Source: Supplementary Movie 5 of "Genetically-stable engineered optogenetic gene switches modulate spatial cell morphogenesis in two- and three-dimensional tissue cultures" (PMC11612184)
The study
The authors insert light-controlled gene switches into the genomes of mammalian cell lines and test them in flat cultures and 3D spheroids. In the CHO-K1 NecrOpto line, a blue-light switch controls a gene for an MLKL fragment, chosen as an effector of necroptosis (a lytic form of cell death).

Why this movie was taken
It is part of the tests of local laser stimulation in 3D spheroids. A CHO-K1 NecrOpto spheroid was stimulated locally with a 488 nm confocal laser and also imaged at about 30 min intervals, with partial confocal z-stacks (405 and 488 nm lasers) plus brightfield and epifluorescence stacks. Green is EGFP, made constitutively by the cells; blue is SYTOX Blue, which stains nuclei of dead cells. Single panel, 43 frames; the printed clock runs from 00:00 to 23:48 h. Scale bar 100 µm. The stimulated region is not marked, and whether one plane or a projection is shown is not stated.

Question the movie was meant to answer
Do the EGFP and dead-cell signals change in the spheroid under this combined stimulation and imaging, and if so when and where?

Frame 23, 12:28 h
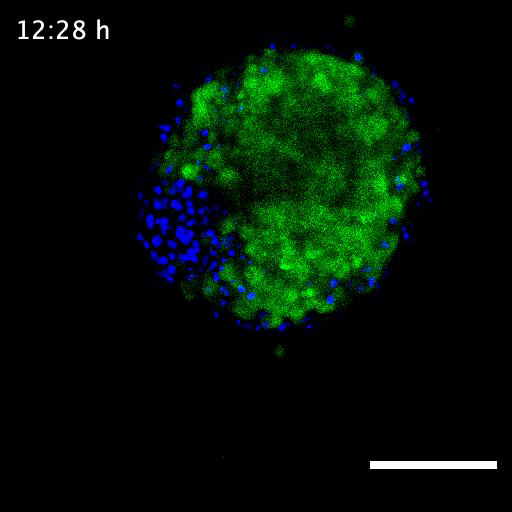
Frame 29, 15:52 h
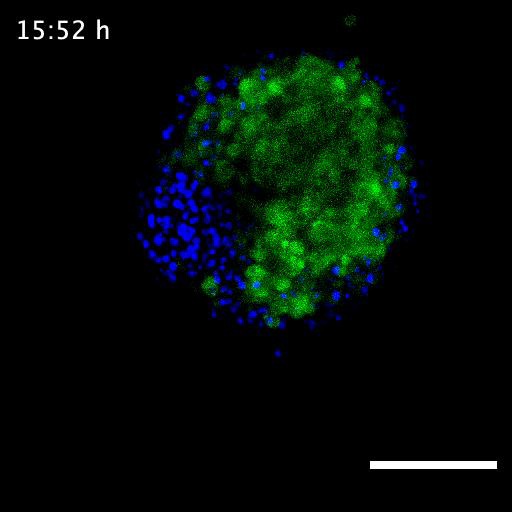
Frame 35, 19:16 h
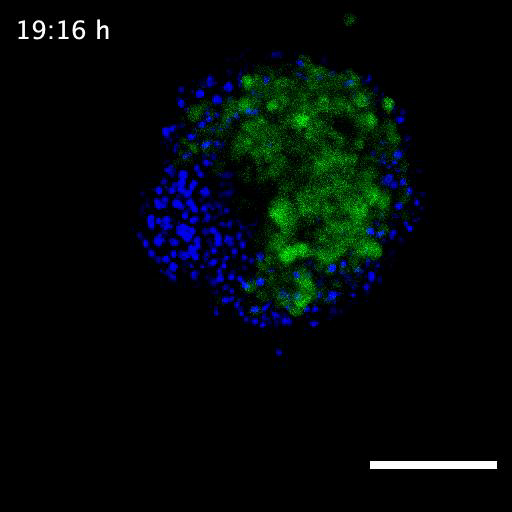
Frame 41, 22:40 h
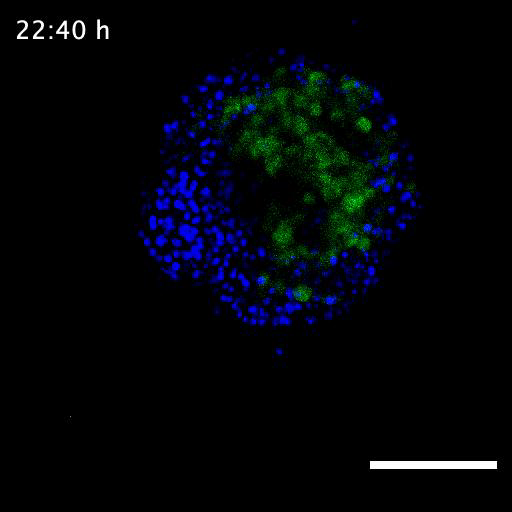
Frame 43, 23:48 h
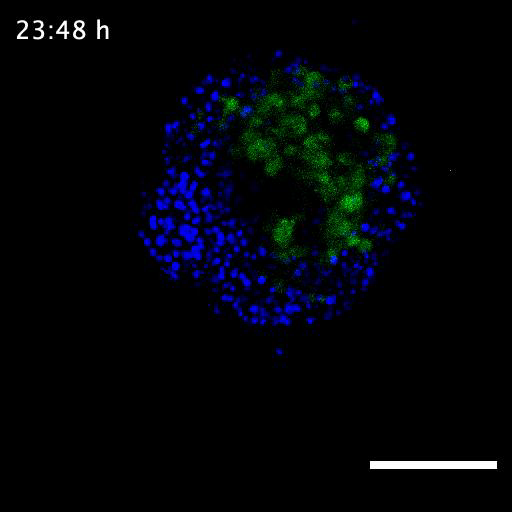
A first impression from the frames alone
Several separated cells brighten in the same frame, then dim or vanish by the next. Seen: at 20:24 h (frame 37) the wedge cell, bright cells in the marginal cluster and a detached cell all stand out in EGFP at once. By 20:58 h the wedge cell and the detached cell have lost EGFP, and the cluster is smaller and dimmer. My notes treated these as separate cell failures. Their coincidence across the spheroid and outside it is the puzzle. Inference: it may be chance, a focus or gain shift, or a shared trigger such as an osmotic, temperature or light-dose event that pushes primed cells over the lysis threshold together. A released diffusible factor is also possible. Not every cell brightens, which argues weakly against a simple gain change.

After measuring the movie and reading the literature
Brightening before fading: likely coincidence, not synchrony
A few cells in a light-stressed cell ball do glow brighter in one frame and fade by the next, but their timing is within what chance gives, and similar brightening precedes fading in a minority (18 of 62) of tracked cells through the movie.

At 20:24 h several green cells stand out in this spheroid; at 20:58 h some have gone. The pixels bear this out only in part. A cell beside the dark wedge rises about 40% in one frame and then falls to a fifth, and one cell in the lower cluster does so less completely. Its bright neighbour was already on a plateau. The detached cell brightened over about three hours before losing more than 99% of its signal in one interval. The four features share a time of loss more than a time of brightening. Nor is lysis shown for the two most striking cells: the wedge cell gains no SYTOX and the detached cell only a trace.

No instrument step is visible. Total EGFP falls and SYTOX rises smoothly, drift is about a pixel, and dead nuclei stay equally sharp. After frame 37, six of 43 bright peaks were lost against 3.7 expected. Four of 43 brightened and were then lost against one expected: unusual for that frame alone (P=0.018), but some frame looks this extreme in 28% of simulated movies, and events are not clustered overall. A large burst would have been seen; a nudge to two to four cells would not.

What remains is weaker and more general. Counting each cell once, 18 of 62 cells that lost EGFP had risen by more than 20% in the step before, against 9% of cells matched for time and brightness. The other 44 had not. Among the 39 that then gained SYTOX, 11 rose. But the 23 without SYTOX gain rose as much, so brightening does not mark proven death. They also looked most compact, whereas in SYTOX-gaining cells compaction is borderline (p=0.055), and total signal does not increase. Played backwards, abrupt appearances are rare, so random focus wander is a poor general account. In the erythromycin control 7 of 17 losses show such a rise and in Movie 3 4 of 16, but few of these losses gain SYTOX. The isolated lower cell lysed with no rise in the frames just before.

Cause is untested. Rounding or contraction of failing cells is my inference; motion between the six projected planes (Fig. S7; Fig. S8) is the main rival for individual cells.

The paper reports gradual surface death from excess imaging, not single-cell brightening or synchrony. Rounding before death is known for light-triggered MLKL (PMC9709077). Verdict: the brightenings are real, the synchrony is most likely chance, and little is left that is new. Raw z-stacks with faster sampling would settle it.

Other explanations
1. Focus, gain or laser step at frame 37: about 3%. Against: smooth field totals, constant sharpness, about 1 px drift, unchanged median peak. Instrument logs unavailable.
2. Shared trigger (osmotic, temperature, light dose, diffusible factor): about 7%. For: frame 37 holds the most flashes (4 of 43, P=0.018 alone). Against: P=0.28 over all frames, no burst in EGFP loss or SYTOX, and the detached cell was already rising for about 3 h. A nudge to two to four cells cannot be excluded at 34 min sampling; adding 4 losses would give single-frame P<0.01.
3. Cells moving in z or leaving through a sparse maximum projection: about 15% as the main cause; 30-50% for the wedge and detached cells, which lack clear SYTOX. For: Fig. S7 says six planes and maximum projection; Fig. S8 planes in the sister experiment are 19.81 µm apart; 23 of 62 losses gain no SYTOX. Against: forward/reverse asymmetry; 39 of 62 losses gain SYTOX against 22% matched.
Tests that could not be run: raw z-stacks, brightfield, laser and focus logs, faster sampling.

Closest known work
Nearest: PMC9709077 (opened, passages): light-activated MLKL gives pronounced cell rounding and then death with sudden nuclear dye entry; dying cells trigger calcium signals in bystanders. Same: a shape change before MLKL-driven loss of membrane integrity. Differs: seconds to minutes, single cells in 2D, no brightening of a bystander EGFP. Left as new: at most a modest statistical brightening in a minority of cells in 3D, cause unknown.
PMC7305196 (opened, passages): MLKL threshold; abutting necroptotic neighbours die about 25% faster; cells swell near death. Differs: contact-dependent, and swelling is opposite to the compact look here.
PMC11967802 (opened, passages): optoMLKL kills cells and illuminated organoids shrink; no single-cell synchrony in the passages read.
PMC11639682 (not opened, abstract in search): ferroptotic trigger waves, a real form of coordinated death; no such wave is supported here.

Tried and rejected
Gain or focus step: not found. First window on the upper detached cell included the spheroid edge; discarded and redone. The linear-hazard chi-square in a check was driven by near-zero expectations and is not used; a check replaces it. A check counted some cells twice (75 losses, 32% rising) and its width ratio (0.66) was not background-subtracted; a check replaces both (62 losses, 29%, 0.837). 'Common in dying cells' was rejected: 44 of 62 do not rise >20%. 'Deaths in the erythromycin control' was rejected: 4 of 17 losses gain SYTOX (24% against 11% matched, p=0.11). Concentration of EGFP by shrinkage is unproven: total signal unchanged on average, but nearly doubled in the isolated cell. The injection test is a simple binomial sum, not an image simulation.

